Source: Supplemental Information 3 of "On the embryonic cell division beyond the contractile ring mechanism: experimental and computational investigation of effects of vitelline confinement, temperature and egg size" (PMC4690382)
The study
The authors combine time-lapse imaging of large eggs (the acorn worm Saccoglossus kowalevskii and the frog Xenopus laevis) with a finite-element mechanical model, to ask how temperature and the vitelline membrane around the egg bear on the mechanics and shape of the first embryonic division.

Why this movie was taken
It is raw data for the 18 °C condition; a companion movie shows the same species at 26 °C. Many in vitro fertilised S. kowalevskii eggs, from one female and one male, lie in a glass dish on a temperature-controlled stage. The eggs are about 400 µm across, and each is surrounded by its vitelline membrane, which has not been removed. Single panel, dissection microscope and ordinary camera, no fluorescent markers. No clock or scale bar; the paper states 4 frames per second, but the real interval in this file is uncertain and many frames are repeats.

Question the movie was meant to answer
At 18 °C, how do the shape and length of the egg and the size of the surrounding vitelline membrane behave during the first division?

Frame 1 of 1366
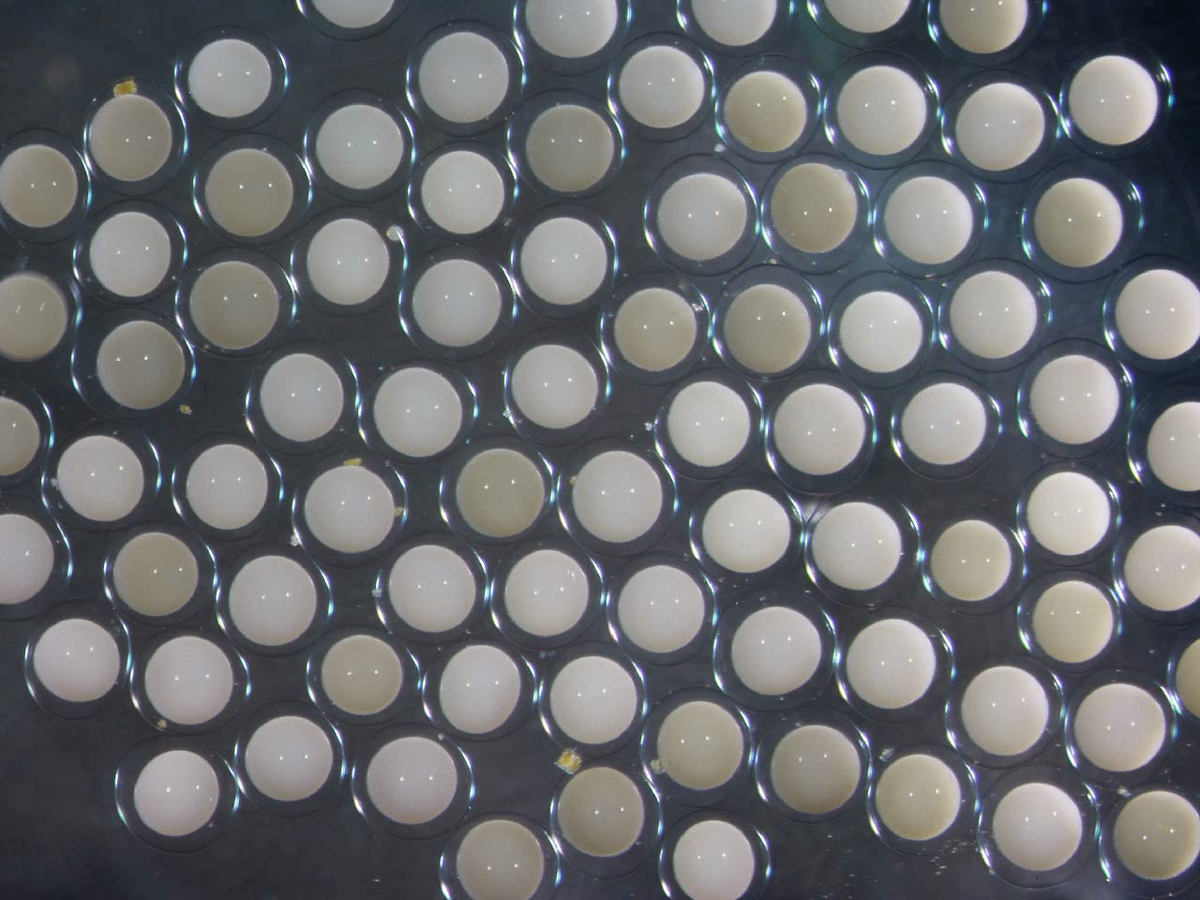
These are one-cell embryos of an acorn worm, a hemichordate, each about 400 µm across and packed with light-scattering yolk that hides the nucleus and spindle. Around each egg, a thin transparent vitelline membrane encloses a fluid-filled perivitelline space. In many marine eggs, fertilisation triggers cortical granule release, which lifts this envelope off the cell surface; the clear gap around nearly every egg here fits that having already happened.

In animal eggs generally, cortical actomyosin tension keeps the cell round. At anaphase, the spindle and its asters direct Rho activation at the equator, where actin and myosin contract and draw in a furrow. Because cytoplasmic volume is nearly conserved, squeezing the equator tends to lengthen the cell along the spindle axis. The experiment asks how far the egg lengthens at 18 °C, and whether the membrane changes size or is close enough to confine it.

The eggs are now undivided, with smooth, nearly circular outlines and no visible furrow, so cortical tension appears roughly even around each cell. The gap leaves some room for lengthening before contact. Some eggs look duller than their neighbours, perhaps reflecting differences in yolk or maturity; fertilisation of each egg can be confirmed only if it cleaves.

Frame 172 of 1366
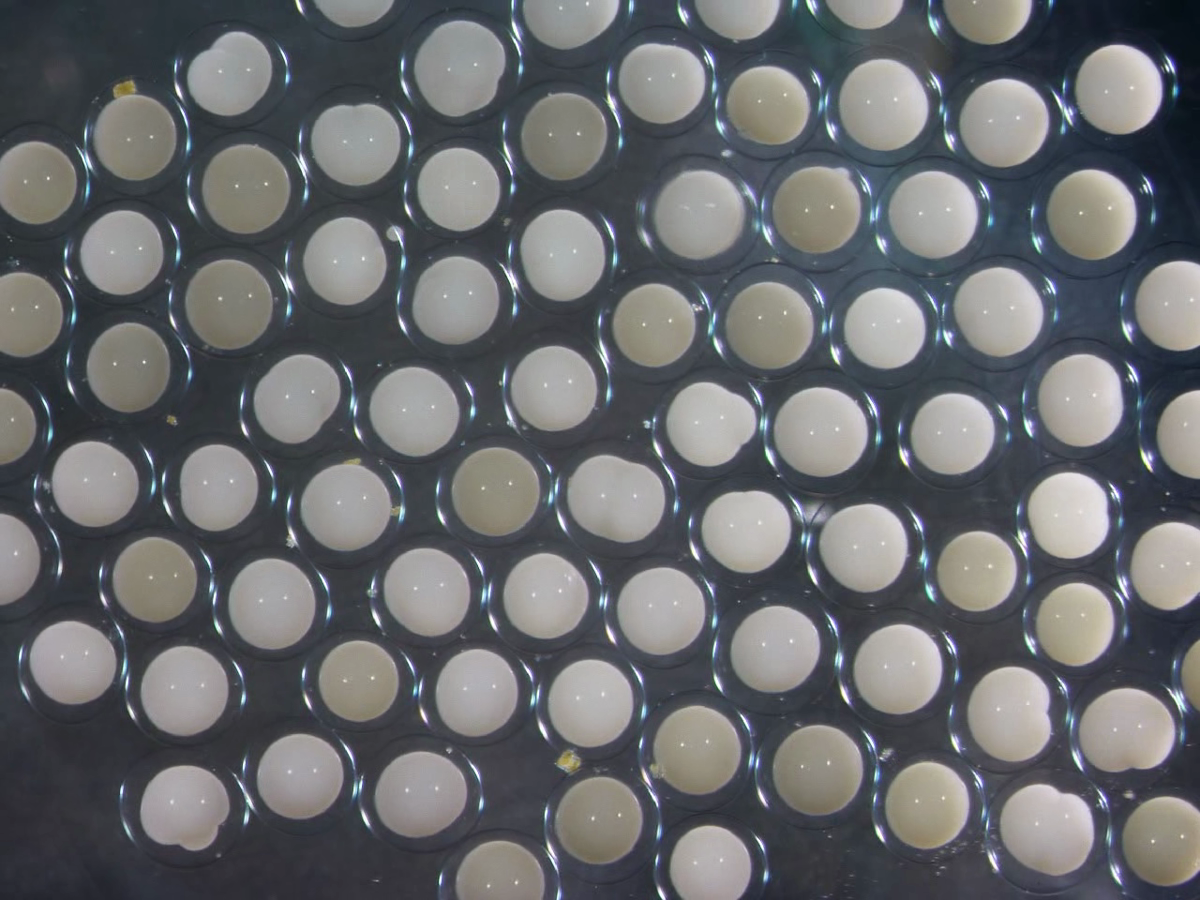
The earliest embryos have entered first cytokinesis, confirming that they are developing. From about frame 115, the outlines of a few pale eggs flatten or dent on one side, and by frame 172 many more carry a distinct notch. The furrow is thus cutting in from one side first rather than as an evenly closing ring, as early embryos of many other species do (PMC12916326). Probably the spindle lies off-centre, toward the animal pole in this yolky egg, so its signals activate Rho and actomyosin on the nearest cortex first; the poles and spindle cannot be seen here.

One advanced egg near the centre of the field has a broad notch and has lengthened across its division plane, narrowing the gap at its ends. The vitelline membranes are at most one or two per cent wider than at the start. Another egg, near the lower edge, has pinched out a small lobe, perhaps an unequal or abnormal cleavage.

Onset is staggered between eggs, and the duller ones remain round, fitting the earlier suspicion that they are immature or unfertilised.

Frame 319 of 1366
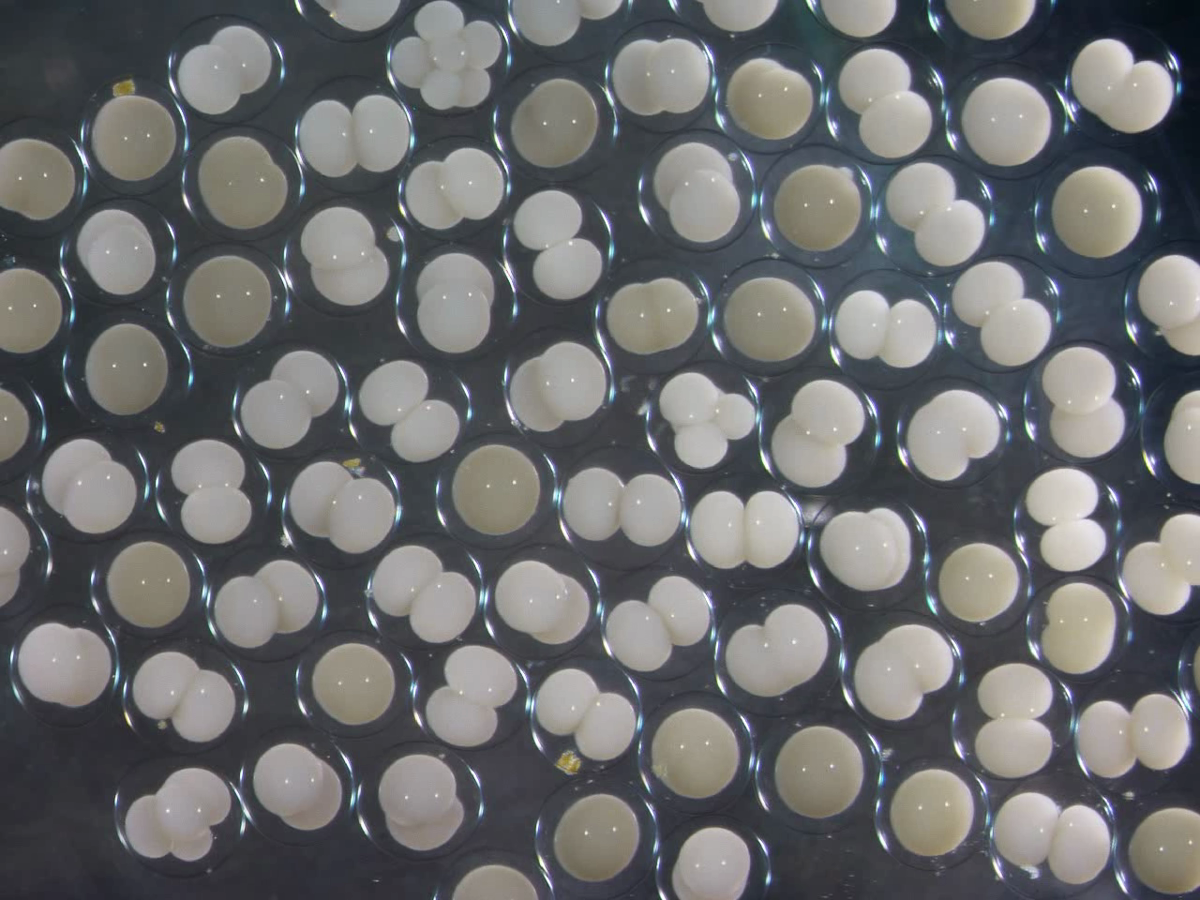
Most pale embryos have now passed from a one-sided notch to two similar-sized blastomeres. In side views the furrow deepens from its starting side while the opposite cortex stays smooth, then indents late, supporting asymmetric ingression. Actomyosin probably drives this, with cortical tension rounding each daughter as cytoplasm is displaced toward the poles. The typical pale embryo is already about a fifth longer than its egg, and its ends approach the vitelline membrane. The membranes have themselves widened by roughly 3 per cent, and they do so around eggs that are still round too, so a dividing cell need not push them out. Close approach alone does not prove that the membrane pushes back.

Three embryos break the pattern. The small-lobed one, a neighbour of the central pair and one near the upper edge split into three or more lobes within one cleavage period. Extra centrosomes from polyspermy could set up several furrows at once, though the spindles are hidden.

Correcting my earlier suspicion, dullness does not always mean unfertilised: one dull egg is now furrowing across its middle and a few others show notches, so some were merely late.

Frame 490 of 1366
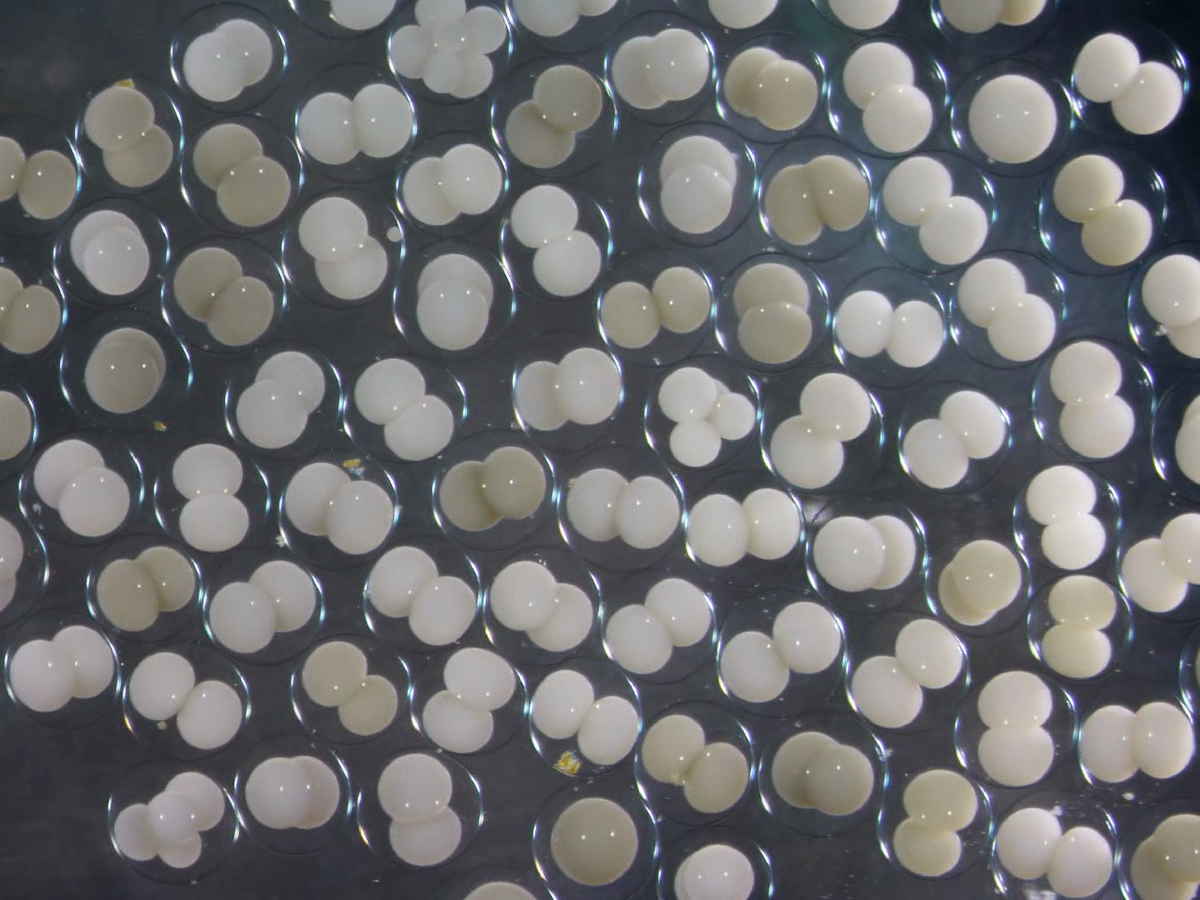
The dull embryos now go through first cleavage as a second, later wave. Almost all were round or barely notched at frame 319, and nearly all are two-celled or deeply furrowed by frame 490, so my early suspicion that they were unfertilised was largely wrong. Their fairly close timing suggests a shared delay, perhaps in egg maturation or sperm entry, rather than a defective division machinery. Where the side is visible, as in the dull egg near the right edge, the furrow again starts on one side and then passes through to the other, lengthening the pair.

The pale embryos show no second division. Several pairs that were ovals pressed together have become rounder, with a narrower contact, as expected if cortical tension outweighs cell–cell adhesion. The typical pair, pale or dull, is now about a quarter longer than its egg, so its ends lie close to the vitelline membrane even though the membranes have widened by about 5 per cent since the start. The multi-lobed embryos keep their lobes.

One dull egg near the lower edge and one pale egg at upper right remain uncleaved, possibly unfertilised or arrested.

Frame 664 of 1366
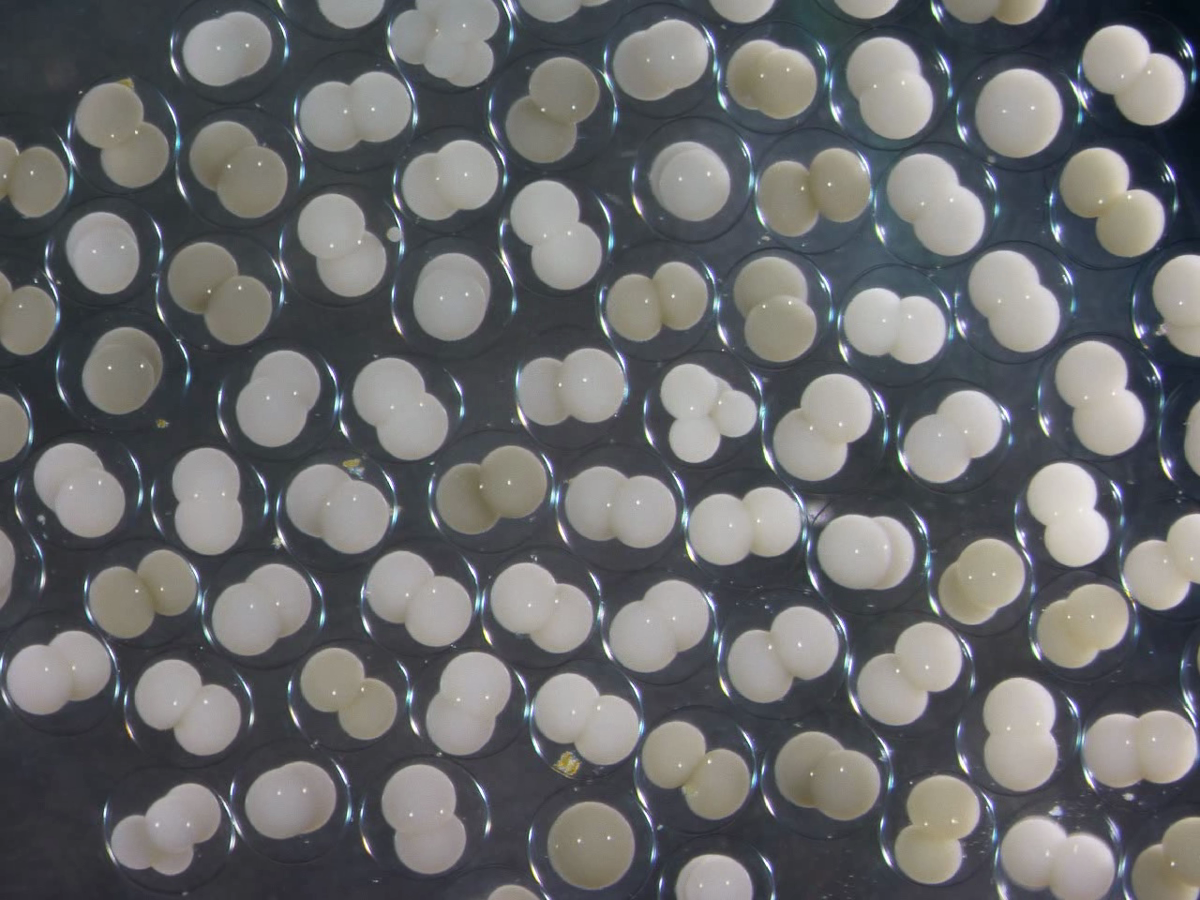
The pale embryos have finished first cleavage, and their sister blastomeres are now settling back against each other. Pairs that were near-spherical cells joined at a narrow neck at frame 490 form broader, flatter contacts by frame 664, shallowing the cleft and shortening the typical pair by a few per cent. This reverses the rounding noted earlier. Probably cortical actomyosin tension falls as the cells leave division, letting adhesion spread the contact; neither is measured here. Push-back from the vitelline membrane is a weaker explanation, because the membranes keep widening, to about 7 per cent over their starting size, and the shortened pairs have more room at their ends. The envelopes around the two uncleaved eggs widen as well, so the cause is probably fluid entering the perivitelline space rather than pressure from dividing cells.

The dull embryos run behind. One in the upper right narrows its contact while the pale pair beside it broadens, suggesting that each embryo's cycle stage, not the shared dish, sets the timing. Some pairs also turn within their membranes, so apparent overlap is not always a change in contact.

The multi-lobed embryos remain lobed, the two round eggs remain uncleaved, and I see no clear second-cleavage furrows.

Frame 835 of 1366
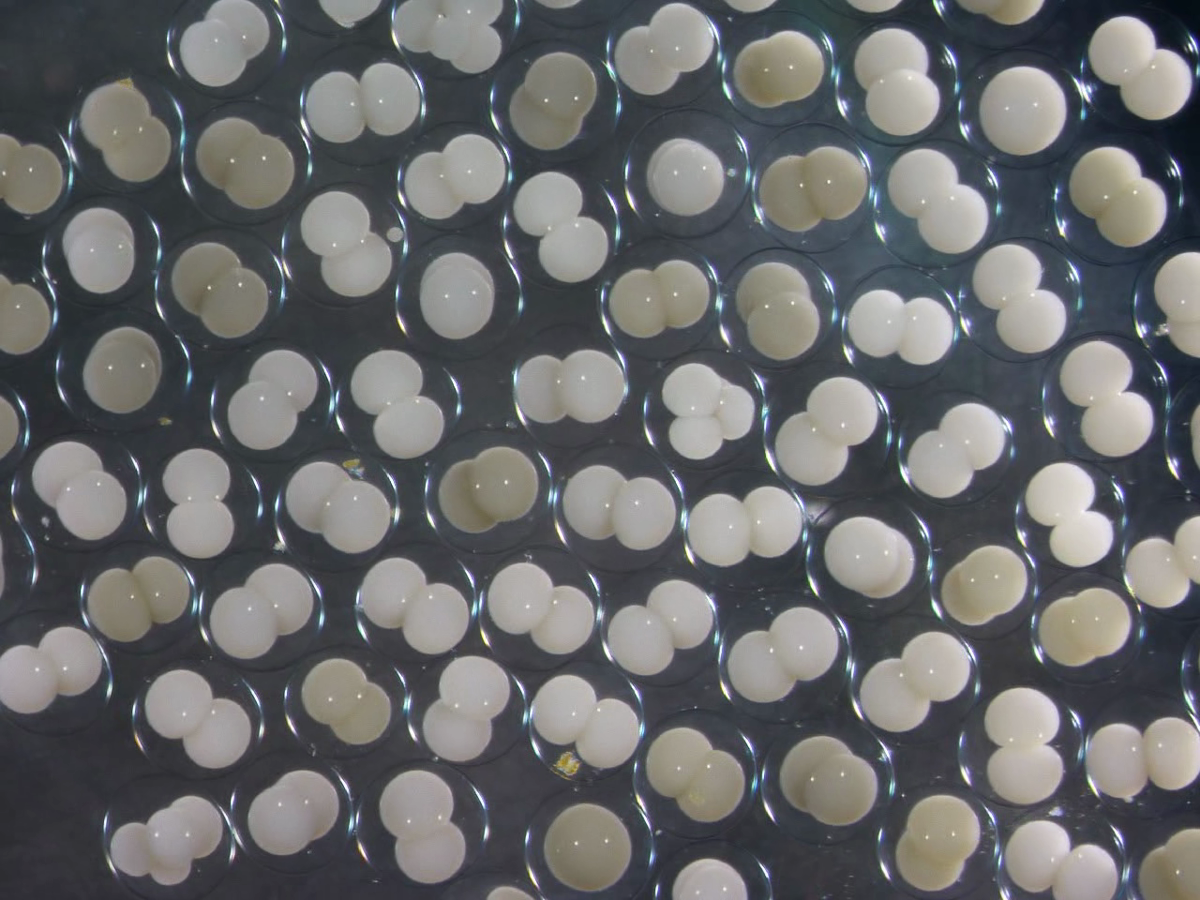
The two cohorts have exchanged phases. Many dull embryos are now settling after first cleavage: pairs that had narrow waists, such as those near the lower edge and at the upper right, form broader contacts and shallower clefts, as the pale ones did earlier, and the typical dull pair shortens from about 27 to about 14 per cent longer than its egg. Meanwhile, many pale embryos are rounding again. From about frame 750, and more widely by frame 835, their blastomeres become near-spherical with deeper clefts, clearest in an upright pair near the lower right.

The pale cells are probably entering second mitosis, when cortical actomyosin tension typically rises in animal cells and outweighs adhesion, and the dull cells are passing through the preceding low-tension phase. That opposite behaviour in one dish supports each embryo's cycle as the timer. It also weakens membrane push-back further, since contacts broaden and narrow inside envelopes that only widen, slowly and steadily, now 8–9 per cent beyond their starting size.

No clear second furrow has appeared, so mitotic entry remains an inference. The two round eggs are still uncleaved.

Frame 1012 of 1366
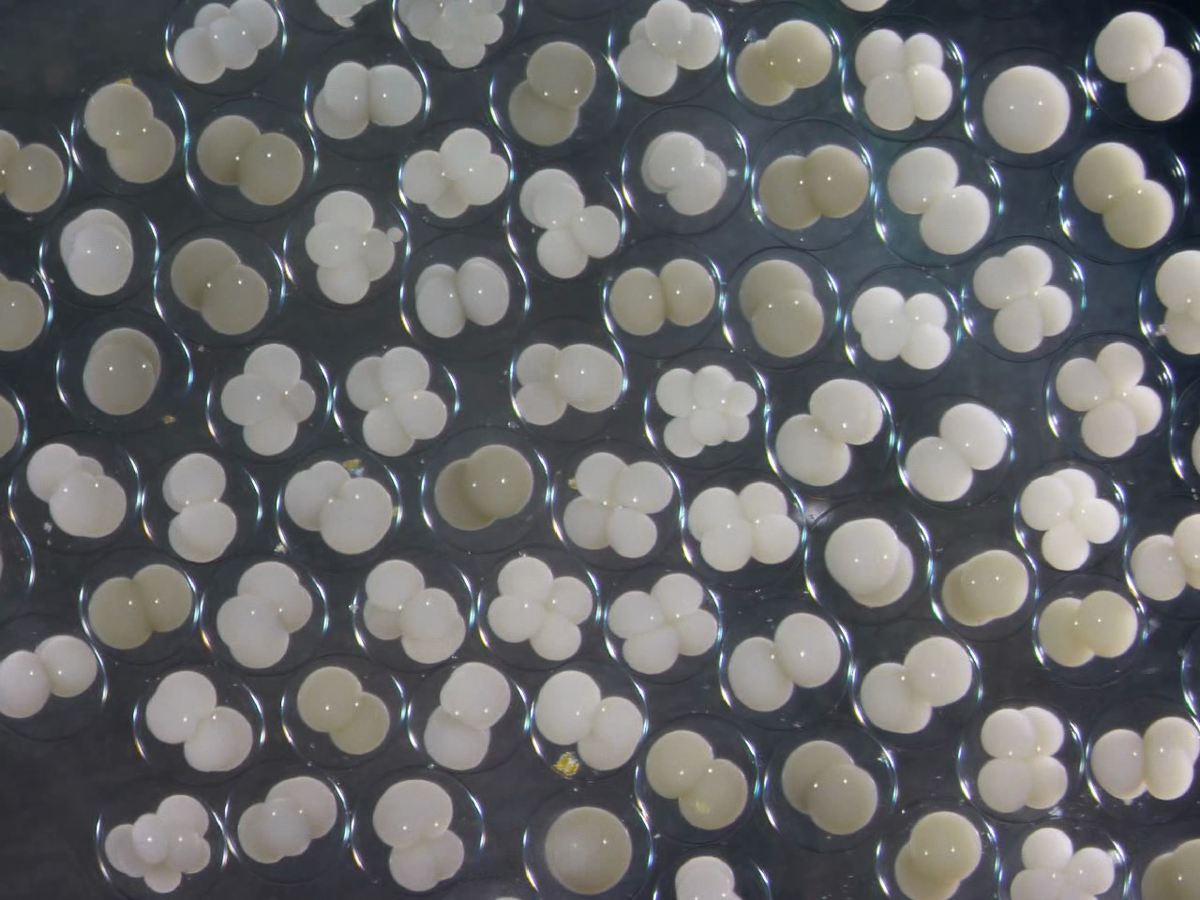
The pale embryos have begun second cleavage, and many are now four-celled, which supports my inference that the earlier rounding marked mitotic entry. The central multi-lobed embryo indents first, by about frame 860, and the bright embryo near the right edge follows at about frame 904. The upright pair near the lower right, clearly rounded at frame 835, furrows from about frame 940 and has four blastomeres by about frame 976. The new furrows cross the first plane at roughly right angles, so each spindle probably lay parallel to the first cleavage plane, although none is visible.

Sister cells are not perfectly synchronous. In the bright embryo, one sister is notched by frame 904 and the other only by about frame 960, and in the upright pair one sister also leads. Each blastomere probably runs its own cycle, loosely matched to its sister's.

The other multi-lobed embryos also subdivide, so their lobes probably inherited working centrosomes and chromosomes; that fits polyspermy without proving it.

The dull cohort remains two-celled, and the two round eggs are uncleaved. The vitelline membranes continue to widen slowly, now nearly a tenth beyond their starting size.

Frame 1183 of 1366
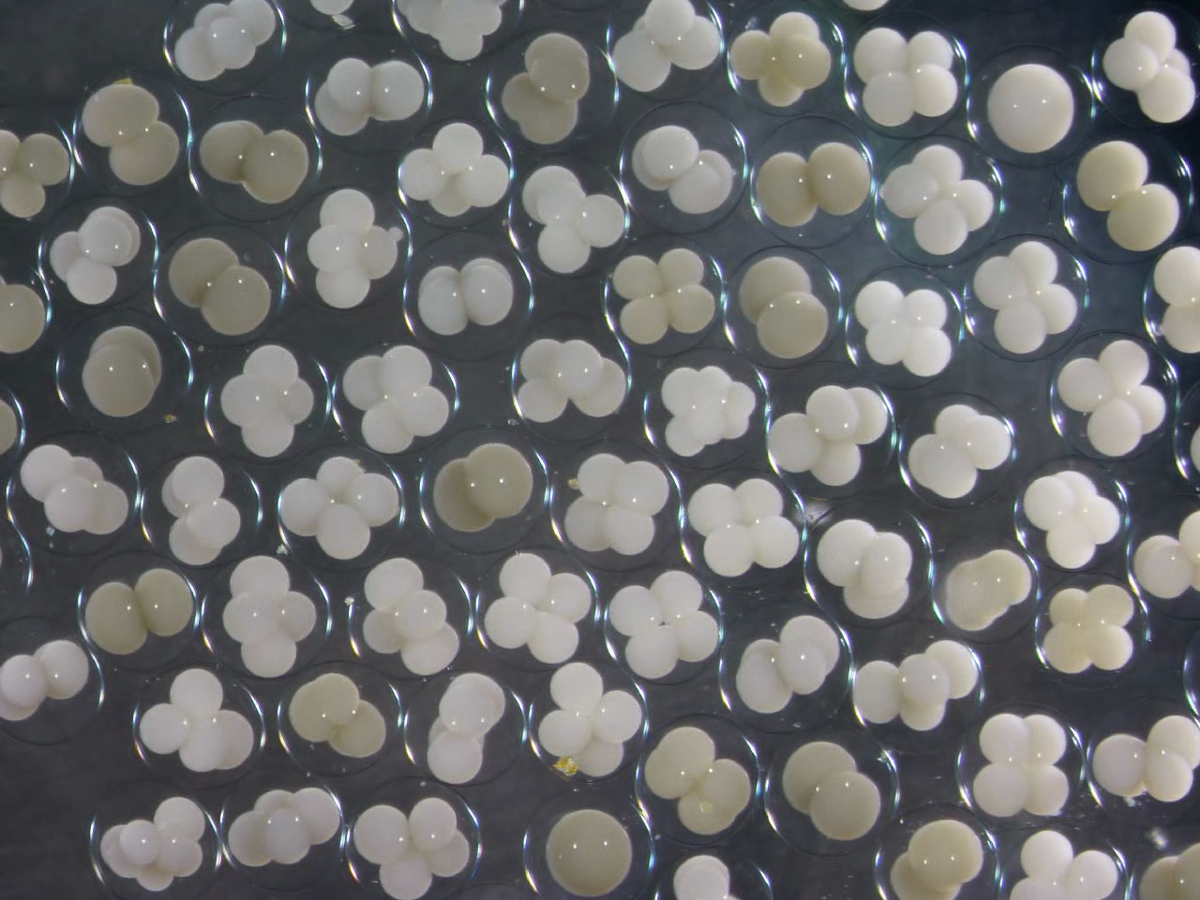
Second cleavage is finishing in most of the pale embryos and has now begun in the dull cohort. Dull pairs near the upper edge and above the field's centre, and a brighter one near the right edge, were two-celled at frame 1012; they notch across both sisters, are clearly lobed by about frame 1132 and are four-celled by frame 1183. Others have only deepened the cleft between rounded sisters, probably as mitotic tension rises. The dull embryos thus repeat the pale sequence with a lag, so their delay did not stop their cell cycle.

The central multi-lobed embryo, early to subdivide, now presses its lobes together with shallower clefts, consistent with post-mitotic relaxation and adhesion. Some four-celled embryos open a small gap where their cells meet, perhaps an early cleavage cavity.

Several embryos still show only three cells, but a fourth may be hidden beneath, so such views say little about sister timing. The vitelline membranes have widened little since frame 1012 and stand about a tenth beyond their starting size; both round eggs remain uncleaved.

